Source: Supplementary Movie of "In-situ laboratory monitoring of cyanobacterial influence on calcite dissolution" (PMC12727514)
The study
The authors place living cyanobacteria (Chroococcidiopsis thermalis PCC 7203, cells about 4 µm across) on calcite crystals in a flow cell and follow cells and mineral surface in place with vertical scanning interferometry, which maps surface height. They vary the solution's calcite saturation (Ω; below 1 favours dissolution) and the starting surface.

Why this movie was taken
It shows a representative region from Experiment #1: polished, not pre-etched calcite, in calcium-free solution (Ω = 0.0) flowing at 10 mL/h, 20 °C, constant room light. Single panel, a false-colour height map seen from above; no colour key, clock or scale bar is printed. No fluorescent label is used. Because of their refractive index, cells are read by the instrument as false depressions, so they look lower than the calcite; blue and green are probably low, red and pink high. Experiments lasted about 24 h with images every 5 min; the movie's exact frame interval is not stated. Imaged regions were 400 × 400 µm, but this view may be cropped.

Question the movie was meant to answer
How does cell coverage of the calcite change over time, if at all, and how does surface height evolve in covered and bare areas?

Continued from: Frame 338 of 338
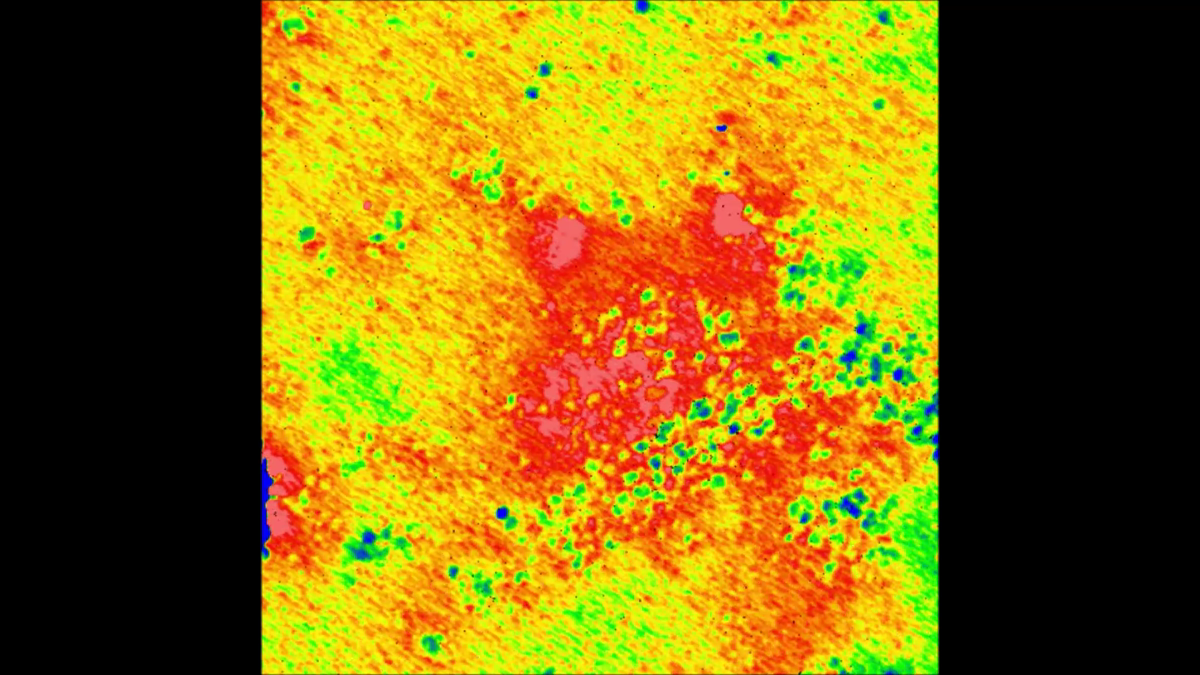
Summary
*Chroococcidiopsis* cells probably cling to calcite and each other through sheath and polymer, while calcium-free flow dissolves the crystal and pulls on weakly held cells. Times assume 5 minutes per frame, although 338 frames would then span 28 h rather than about 24 h; the first three maps are identical.

The cells began as one dominant aggregate with scattered clumps. Long quiet periods were broken by three abrupt redistributions: across the failed reading at frame 32 (about 2.7 h), at frame 122 (about 10 h) and at frame 250 (about 20.7 h). The first removed the flank linking the right-hand lobe to the neighbouring clump. The first two followed directly on lost readings, so a bubble or flow surge is the probable cause, though none is seen. Most cells then re-anchored, while a few drifted. I saw no recognisable division.

The calcite's slanted grain sharpened gradually, consistent with slow etching. Bare calcite near the aggregate rose steadily relative to distant calcite, from no difference at the start to the largest contrast at the end. After about frame 205 single frames scatter widely around this trend.

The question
The movie answers it partly. Coverage changes in steps. The area read as cells falls from about 14% of the view to 11% across frames 31–33 and to 8% by frame 122. The slow decline between steps is partly cells reading shallower in place, and from about frame 205 the readings are too variable to count lost cells. Frames 121–122 and 249–250 mainly redistribute cells, and frame 261 shows the new layout holding.

Surface height is less clear. Bare areas far from the aggregate become relatively lower, while calcite around it stands higher (frames 165, 261, 338), which fits slower dissolution near cells. However, the raised zone includes bare mineral and takes in a ridge and high spots, and the right-hand groups, present only since frame 250, have no comparable rise. Calcite uncovered at frame 250, after more than ten hours under the dense cluster, shows no clear footprint. Without an absolute height reference, rates and protection remain unproven.

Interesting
1. Cells yield in sudden, collective steps. Polymer may hold until a force threshold is passed, and calcium-free solution might weaken calcium bridges within it. In early *Pseudomonas* biofilms, passing bubbles scrape and rearrange cells (PMC5460265). The stepwise movement is certain; the mechanism is speculative. Test it with controlled flow pulses and bubbles, with and without calcium at matched Ω, while staining polymer.

2. The raised zone grows slowly, fades with distance from the aggregate and extends beyond individual cells. Cells might create a shared chemical or diffusion halo, but resistant mineral, particles or levelling could contribute. The rise is fairly certain; a cellular cause is not. Compare living, killed and photosynthesis-inhibited cells with inert beads, using pH microsensors and a masked height reference.

3. Drifting cells move in jumps, and one stopped about a cell width from a clump near frame 310 and remained there to the end. Clumps may recruit cells through sticky polymer reaching beyond them, or the cell may simply have met a stickier spot. The arrest is fairly certain, but contact is not seen and it is a single case. Track many fluorescent cells and beads past clumps, before and after enzymatic polymer removal.

